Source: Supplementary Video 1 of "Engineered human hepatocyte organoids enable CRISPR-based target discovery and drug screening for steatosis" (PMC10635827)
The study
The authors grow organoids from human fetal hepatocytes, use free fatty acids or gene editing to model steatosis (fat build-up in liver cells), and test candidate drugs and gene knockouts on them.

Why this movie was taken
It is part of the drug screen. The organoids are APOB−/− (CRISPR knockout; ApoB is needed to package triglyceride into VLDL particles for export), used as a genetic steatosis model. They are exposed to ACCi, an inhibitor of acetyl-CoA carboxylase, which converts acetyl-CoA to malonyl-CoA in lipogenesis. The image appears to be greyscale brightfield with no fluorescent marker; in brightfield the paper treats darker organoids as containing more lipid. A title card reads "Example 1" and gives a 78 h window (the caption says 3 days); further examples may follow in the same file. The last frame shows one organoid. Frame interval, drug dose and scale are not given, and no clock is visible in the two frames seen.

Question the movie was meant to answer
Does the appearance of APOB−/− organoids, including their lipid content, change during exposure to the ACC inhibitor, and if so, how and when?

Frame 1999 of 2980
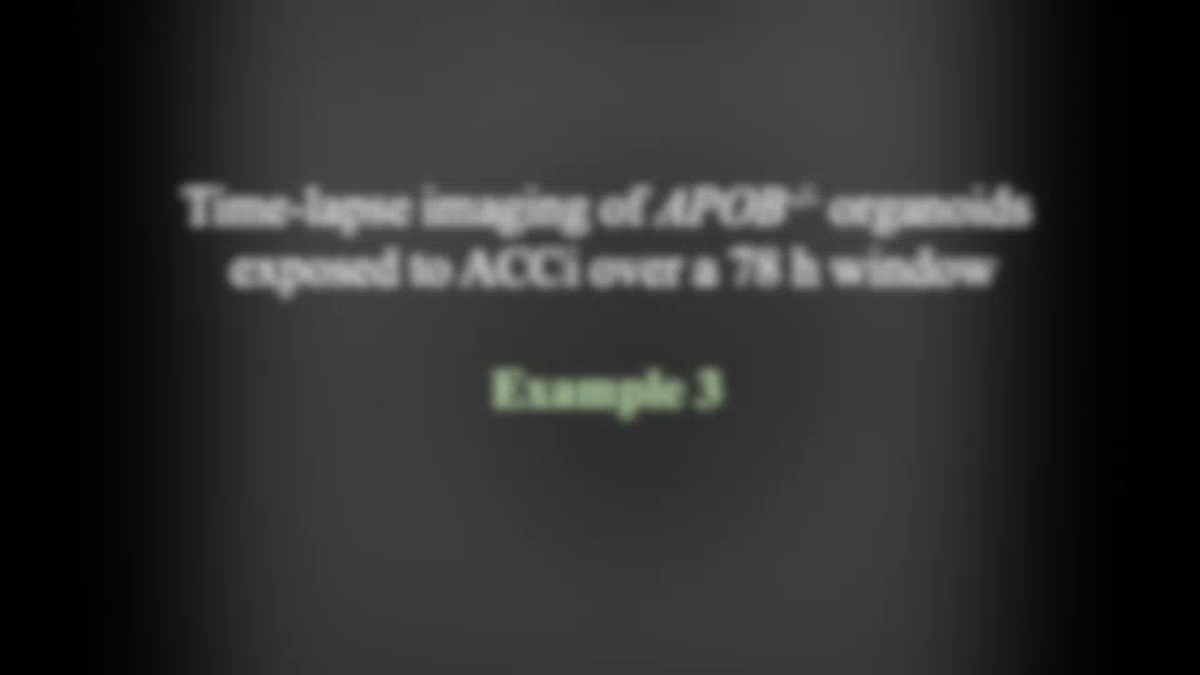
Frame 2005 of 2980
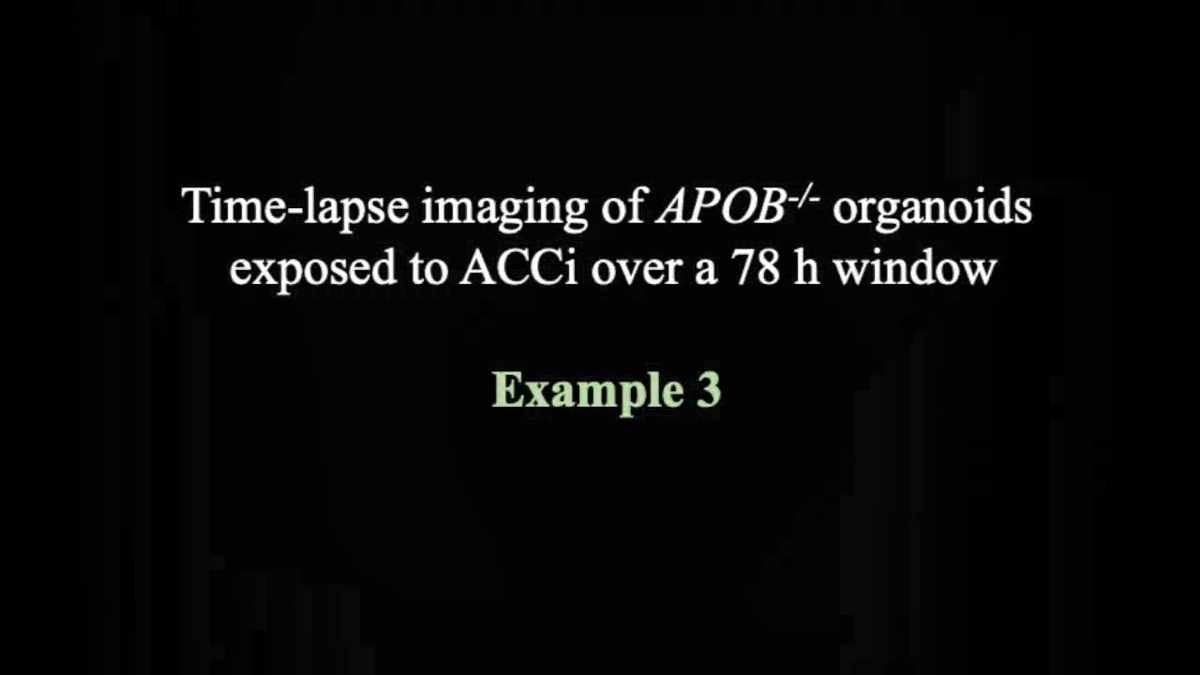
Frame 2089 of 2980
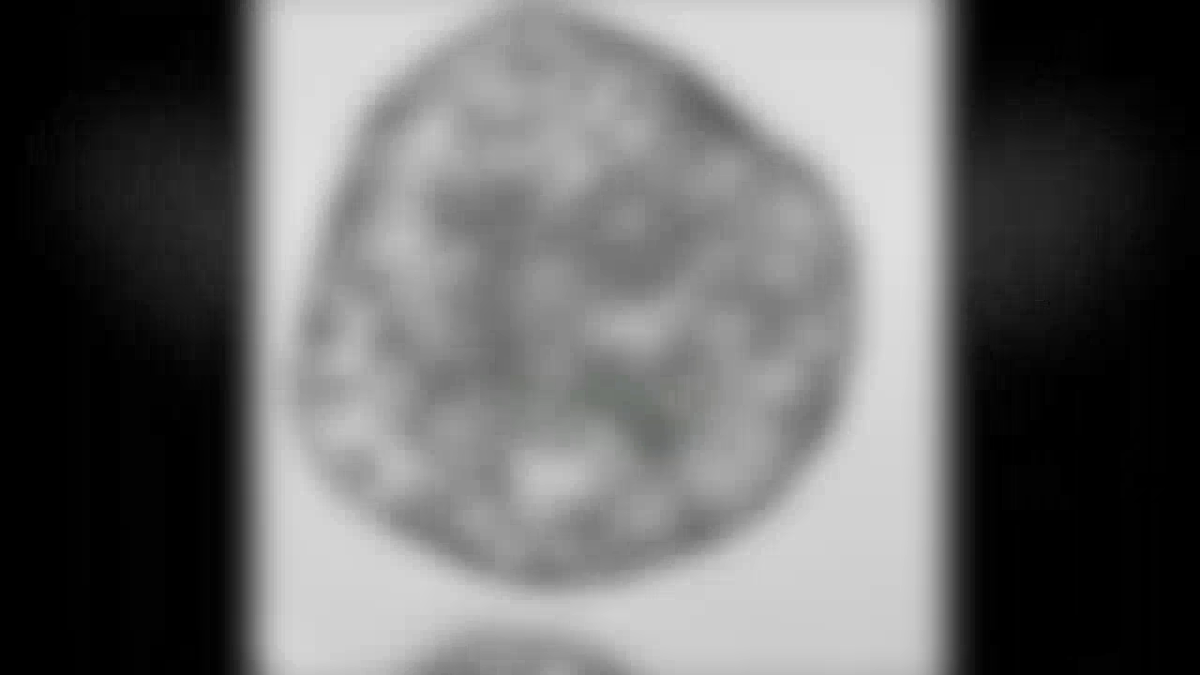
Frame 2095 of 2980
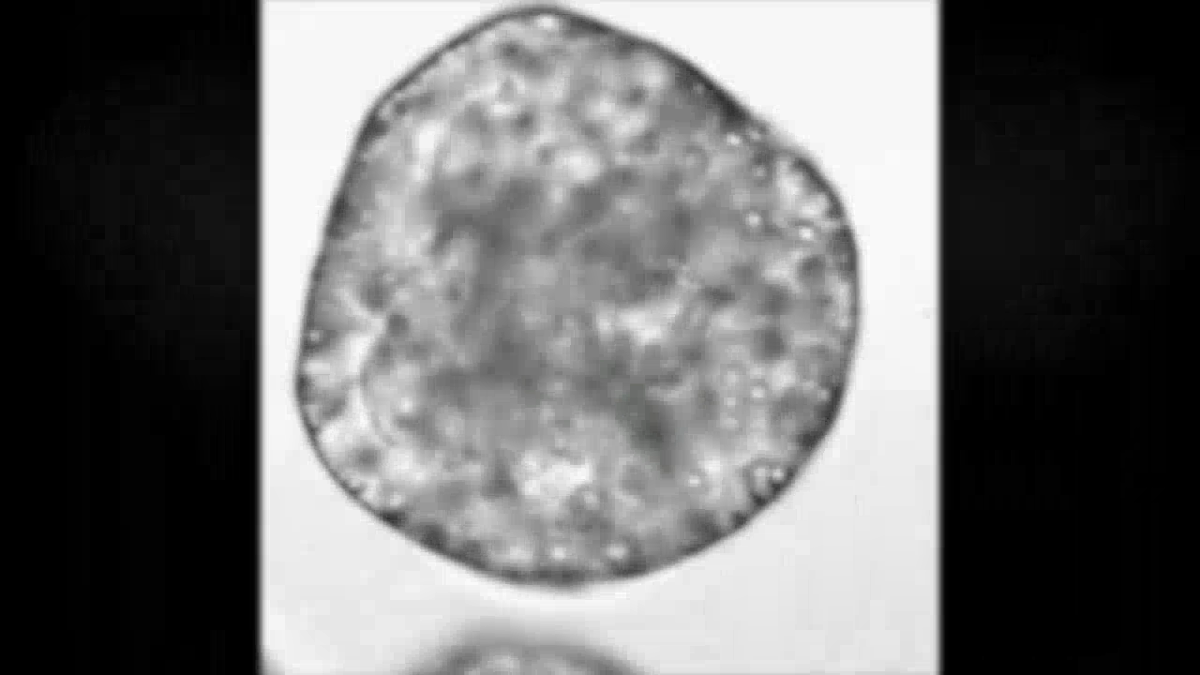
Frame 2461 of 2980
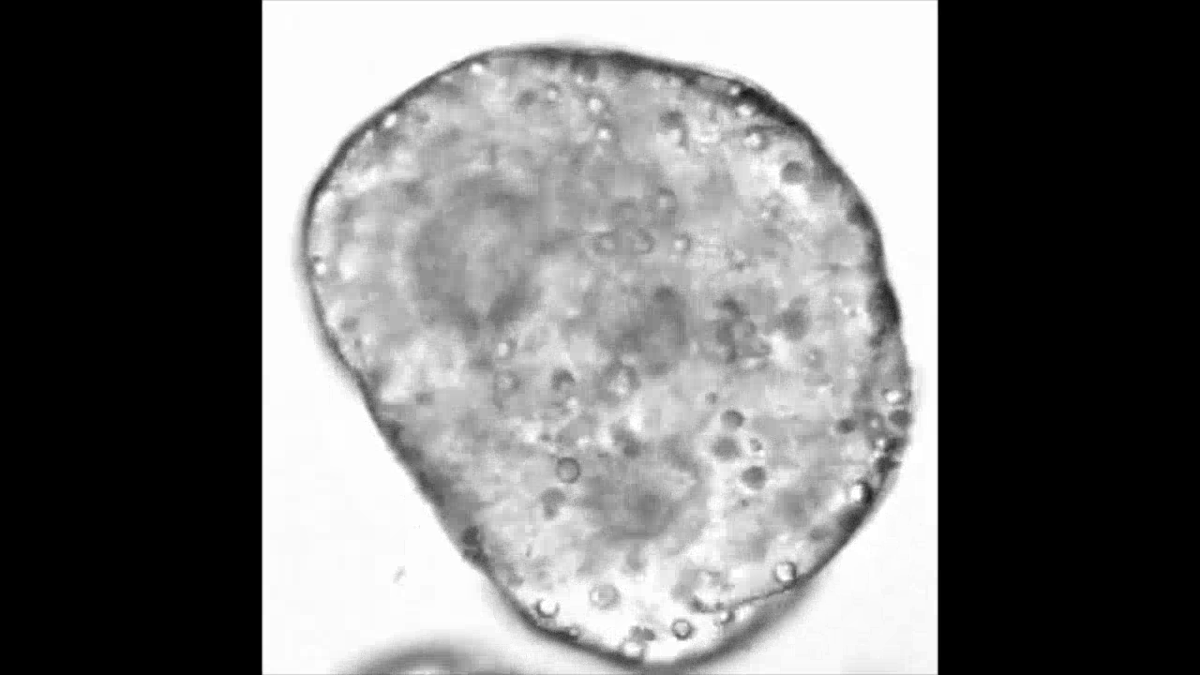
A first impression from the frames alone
Large rounded compartments appear, then seem to give way to compact dark foci. Frames: a wide, pale-bordered round compartment is visible at upper left (2147, 2230, 2313), and a second, crisply bounded one with a bright centre low in the interior (2313). By 2396 both have pale arc borders and grey contents. By 2461 to 2645 dark patches sit near both former sites, most clearly at upper left (2562). Compartments that empty or simply drift out of focus need not end as local dark foci. Inference: these could be bile-canaliculus-like lumens that fill and collapse, or inner cell clusters that compact. If lumens, ApoB-null hepatocytes may be changing secretory or polarity state during ACC inhibition. The background mentions no such compartments.

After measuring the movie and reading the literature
Round spaces inside fatty liver organoids appear to close
In a movie of fat-loaded human liver organoids given a fat-synthesis blocker, two of three round inner compartments that could be followed, in two organoids, appeared to shrink and close, but there is no depth imaging to prove it and no untreated movie to say whether the drug matters.

Two tests that would settle this, a z-stack and an untreated movie, do not exist. Liver cells in organoids build secretory cavities between them; the first reader saw two rounded compartments in the third organoid and thought they gave way to dark foci. One of those two stands up.

The upper-left compartment can be followed continuously. Its fitted radius rises from about 80 to 98 pixels, then falls to 40 between frames 2371 and 2551, about 16 hours if the example evenly fills 78 hours. On average the rim stays stronger than at control sites, though single control values overlap, and organoid area changes by only 4%. Five control sites show no steady decline. Around the minimum the site is the darkest place inside the organoid, 3.5 standard deviations below the median at 2561, and it fades by about 2740.

The lower compartment is plainly bounded near 2311 and looks smaller at 2381, but my fit failed on it, and its later dark focus looks largely like clustered droplets. It does not count.

The neighbour cut off at the left of Example 1 gives a second case. Its obvious pale cavity widens until about frame 420, narrows, and is essentially gone by 800 while the outer edge hardly moves. The field border cuts it, so sideways movement may contribute. That makes two of three compartments, in two of four organoids.

Blurring a frame hardly changes the fitted radius, but a compartment rising or rolling through the focal plane remains possible at 24%: the south outline softened, and the north outline had softened during the earlier enlargement. A compacting ball of cells is also possible, since the contents look grey. Closure of a lumen-like cavity is my choice at 60%.

What is seen is shrinkage in one plane. Fluid content, apical identity and cause are untested, and the two closures are about a day apart. The paper uses the video for lipid loss and mentions no such compartments in the passages I found; Figs 1-4 show no time-lapse, and Supplementary Fig. 7d was unavailable. The nearest paper I opened shows HepaRG canaliculi dilating and constricting without any drug (PMC8272035); lumens are known in this organoid type (PMC11091073). What is left as new is a live record of two apparent closures in these mutant, treated organoids: ordinary behaviour in a new setting, not evidence that blocking lipid synthesis alters polarity.

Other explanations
1) Vertical displacement, focus change or slow rolling past a constant sphere: about 24%. For: no z-stack; outline sharpness changed, south 17-23 early to 10 by 2351 and 7-8 by 2551, north 31-33 to 16 by 2351 (so the earlier enlargement in particular may be partly focus), west about 24 to 16 by 2551. Against: average rim contrast rose, centre hardly drifted, east and north outlines did not blur further during 2371-2551, and blurring does not mimic it. The Gaussian test is not a true through-focus stack; not excluded. 
2) Inner ball of cells that compacts or is absorbed: about 13%. For: grey contents, pale halo outside the rim, ends as a dark body. Against: only indirect, the plain cavity in Example 1's neighbour. 
3) Optical clearing through lipid loss or display brightening: about 3%. It would fade the rim in place; the rim moved inward. It may explain the late loss of the dark focus, since the interior median rises from 160 to 214. 
Splices or frozen frames: no evidence, consecutive kept frames differ by about 8-15 grey levels throughout.

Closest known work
NEAREST OPENED: PMC8272035, time-lapse of HepaRG bile canaliculi over 48 h, with gradual repeated constriction and dilation without drug, and dilation then constriction with entacapone. Same: hepatocyte cavities widening and then closing over hours. Differs: 2D cell line, different drug. 
PMC11091073 (opened): human fetal hepatocyte organoids have MRP2+ bile canaliculi; adult hepatocyte organoids can have larger lumens. Same organoid type; no closure over time in passages read. 
PMC12893922 (opened): adult human hepatocyte organoids have wide disconnected round CD13+ lumina in expansion medium, thinner and connected ones in differentiation medium. Differs: fixed endpoints. 
PMC13039810 (opened): functional lumens in hESC hepatocyte organoids, static. 
PMC12238380 (abstract only): lumen dynamics in other epithelial organoids. PMC9271096 (abstract only): ACC1 loss in intestinal organoids, not lumen closure. 
LEFT AS NEW: only the live record of two apparent closures in APOB-/- human fetal hepatocyte organoids under ACC inhibitor. One search for ACC inhibition with hepatocyte polarity found no match.

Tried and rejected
Unrestricted ring fit (minimum 15 px): often captured by droplets, and control gradients were as high as the target's; replaced by a 30 px floor. Lower-compartment fit: unstable, discarded. Example 2: a pale patch on the left near 1471-1541 is ill-defined and not counted. First neighbour kymograph failed on a missing frame number, repeated. Tight synchrony: rejected, closures differ by roughly a day. De novo appearance at 2147: rejected. Literature on ACC and lumen or polarity: no direct precedent in two searches.

